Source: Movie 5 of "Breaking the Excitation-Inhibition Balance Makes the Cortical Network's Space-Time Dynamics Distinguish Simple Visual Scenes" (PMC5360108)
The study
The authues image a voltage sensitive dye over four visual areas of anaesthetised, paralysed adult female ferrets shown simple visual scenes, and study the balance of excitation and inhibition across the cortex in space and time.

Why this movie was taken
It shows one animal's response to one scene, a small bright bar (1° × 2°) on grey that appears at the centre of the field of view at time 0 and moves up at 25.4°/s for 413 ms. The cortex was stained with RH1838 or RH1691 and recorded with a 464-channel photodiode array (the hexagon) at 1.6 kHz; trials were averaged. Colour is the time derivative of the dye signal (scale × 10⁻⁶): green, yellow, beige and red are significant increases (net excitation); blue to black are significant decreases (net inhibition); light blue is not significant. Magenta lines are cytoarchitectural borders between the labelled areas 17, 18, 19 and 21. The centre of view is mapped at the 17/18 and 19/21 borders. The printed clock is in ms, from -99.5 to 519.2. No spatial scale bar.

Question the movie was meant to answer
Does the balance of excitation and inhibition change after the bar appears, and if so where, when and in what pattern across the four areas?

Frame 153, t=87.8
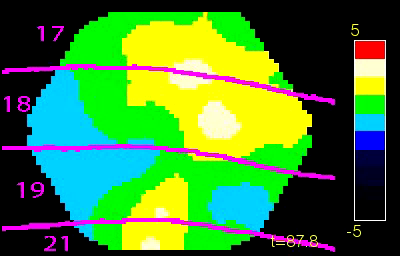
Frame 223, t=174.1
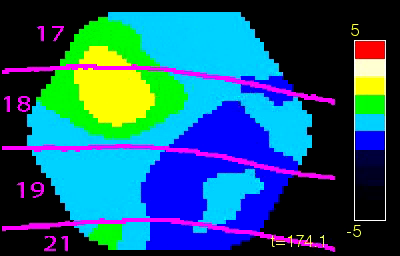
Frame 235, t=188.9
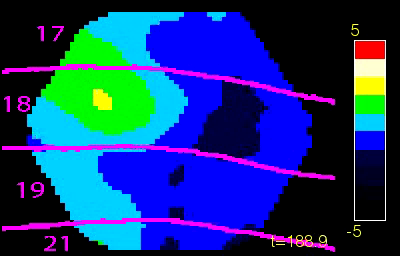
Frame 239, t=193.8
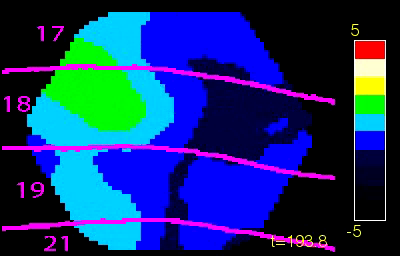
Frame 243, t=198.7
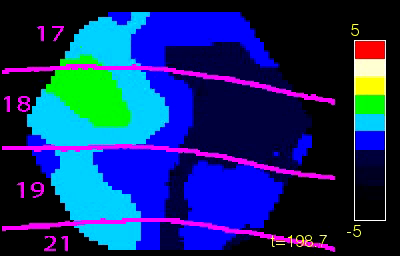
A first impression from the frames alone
The site of steepest fall retraces the earlier path of excitation after a long delay that grows near the end. Seen: leading excitation goes from mid-18 (58 to 88 ms) to beside the 17/18 border (about 112 to 130 ms), then to focus-side 18 (about 167 to 189 ms), with its last trace nearer the edge (198.7 to 208.6 ms). The steepest fall visits roughly the same places in the same order: mid-18 (about 233 ms), beside 17/18 (about 310 to 320 ms), focus-side 18 (about 334 to 379 ms) and the edge zone (about 433 to 519 ms). Reading times from frames, the lag is very roughly 150 to 200 ms, rising above 220 ms for the last site. The notes describe a handover between late centres but not this whole-path replay. Inference: each population may carry a fairly fixed-duration depolarisation followed by repolarisation, so the cortex re-expresses the motion path with opposite sign. The longer last lag may mean that later sites are held depolarised until the bar stops.

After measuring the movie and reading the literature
Falling activity chases earlier rise across visual cortex
After a bar moves up from the centre of view, the place where the ferret's cortical voltage signal falls fastest follows the route of the earlier rise, as the source paper already reports, but the delay is not one fixed interval: most of the cortex falls almost together near 255 ms and only the far end falls much later.

Two limits come first. The natural control, a map of the response to a stationary bar, is not among the movies. And a test of chance did not pass cleanly: when the map of fall times is turned or mirrored, 7 of 71 versions match the rise times as well as the real one. The evidence below is one animal, filtered at 40 ms.

When a small bar appears at the centre of view and moves up, the dye signal over the ferret's visual cortex first rises and then falls. The strongest rise moves from mid-18 at 58 ms to beside the 17/18 border at 112-130 ms and to the focus-side part of 18 by 167-199 ms. The strongest fall visits the same places in the same order: mid-18 at 233 ms, near the border at 310-320 ms, the focus side at 356 ms and the edge after 433 ms. So the first reader's sequence is there.

The first reader's account of it is weaker. At 80% of 422 grid points the deepest fall comes within 200 ms of the rise, and at 20%, toward the focus-side end, it comes later. The lag is a step, not a slow growth. A fixed-length depolarisation predicts that fall times shift one-for-one with rise times; where the first fall is early, they shift by only 0.33 ms per ms, so that fall is closer to simultaneous, around 255 ms. Rise times span so little that a fixed lag cannot be fully excluded. Later falls occur at 345-368 ms in 6 of 16 strips and 482-506 ms in 8 of 16. They explain 33-52% of the long-lag points as a switch to a deeper later fall; the rest have no early fall. The edge is already falling at 340 ms, before the bar stops at 413 ms, which speaks against cells being held up until the stop. What causes any of the falls is untested.

In Movie 7 a late moving rise is followed by a moving fall, with lags of 119-157 ms in 5 of 7 strips; its early wave shows no relation, and Movie 6 is mixed. Movie 4 has almost no long-lag points (at most 1 of 354).

The source paper already reports the core. Its Figure 3 legend for this scene says the inhibition moves 'pursuing the earlier NEX' in 17/18 in 7 of 8 animals, and Figure 6B plots the delay at each location. An earlier paper by the group describes falls behind moving bars. What remains, the place of the long delays and the stepped fall, is a small, unreplicated detail.

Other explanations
1. Fixed-length local depolarisation replayed along the path (first reader), about 25%. For: median lag 143-148 ms; 5 of 7 strips in Movie 7's late wave. Against: slope 0.33 instead of 1 for first troughs, 2.1-2.7 when the late points are included; 20% of points above 200 ms; surrogate test not passed.
2. Late sites held depolarised until the bar stops (first reader), about 10% as the general cause. For: 40-56 of 422 points lack an early trough; the edge derivative is near zero at 220-300 ms. Against: the edge is already falling at 340 ms (-1.0) and 360 ms (-1.3), before the stop at 413 ms; paper states moving bars had no OFF response in the centre zone.
3. The 482-506 ms trough is tied to the bar's end, about 35% (can coexist with the best explanation). For: 8 of 16 strips, and the 19/21 patch goes from 0.0 at 400-440 ms to -1.5 at 500. Against: in Movie 4 the bar starts at the same place and its renewed fall is at about 575-600 ms.
4. The 345-368 ms trough follows the bar's retinotopic passage, about 40%. For: leftward drift. Against: no separate second NEX seen.
5. Filter, colour-step or pulse residue: under 10% for the order of sites, about 20% for extra troughs, some only one colour step deep.

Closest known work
PMC5360108 (source, opened): same scene, same pursuit in 7 of 8 animals, same delay measure. Left over: where the long-lag minority lies and that it is a step.
PMC3691547 (Harvey and Roland 2013, opened passages): nearest other paper. dV/dt falls behind moving bar representations and along the path, with its minimum almost simultaneous over four areas at 473 ms. Differs in two bars and occlusion.
PMC2936513 (opened passages): cat dye imaging and field model, moving squares give propagating activity; I found no derivative retracing the path in those passages.
PMC2441438 (not opened, abstract): stimulus duration and ON/OFF dye responses.
Creutzfeldt 1974: known only as cited in the source: moving bar depolarises then hyperpolarises cat cells.

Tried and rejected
Rejected: one fixed lag. Whole-window slope 3.54; windowed slope 0.94 not robust, since window-free first troughs give 0.33 below 200 ms and 2.06-2.71 overall. Rejected: smoothly growing lag (step). Rejected from my first draft: that most long lags are a switch to a later trough; only 27-43 of 83 are. Not passed: rotation/mirror surrogates, 7 of 71 in the main movie and 5 of 71 in Movie 4 reach the observed value. Against repeat: Movie 7 early wave rho 0.03; Movie 6 early rho 0.36. Movie 6 late pair rho 0.73, slope 0.41, lag 174-198 ms, 149 points. Movie 7 late pair rho 0.77, slope 0.61, lags 133-353 ms (10-90%), because some strips mix two NEX waves. Areas 19/21: rho 0.63 main, 0.19 Movie 4, -0.14 Movie 6. Bar-end rule: not repeated in Movie 4. Could not run: stationary bar, different speeds, raw dye data, more animals.

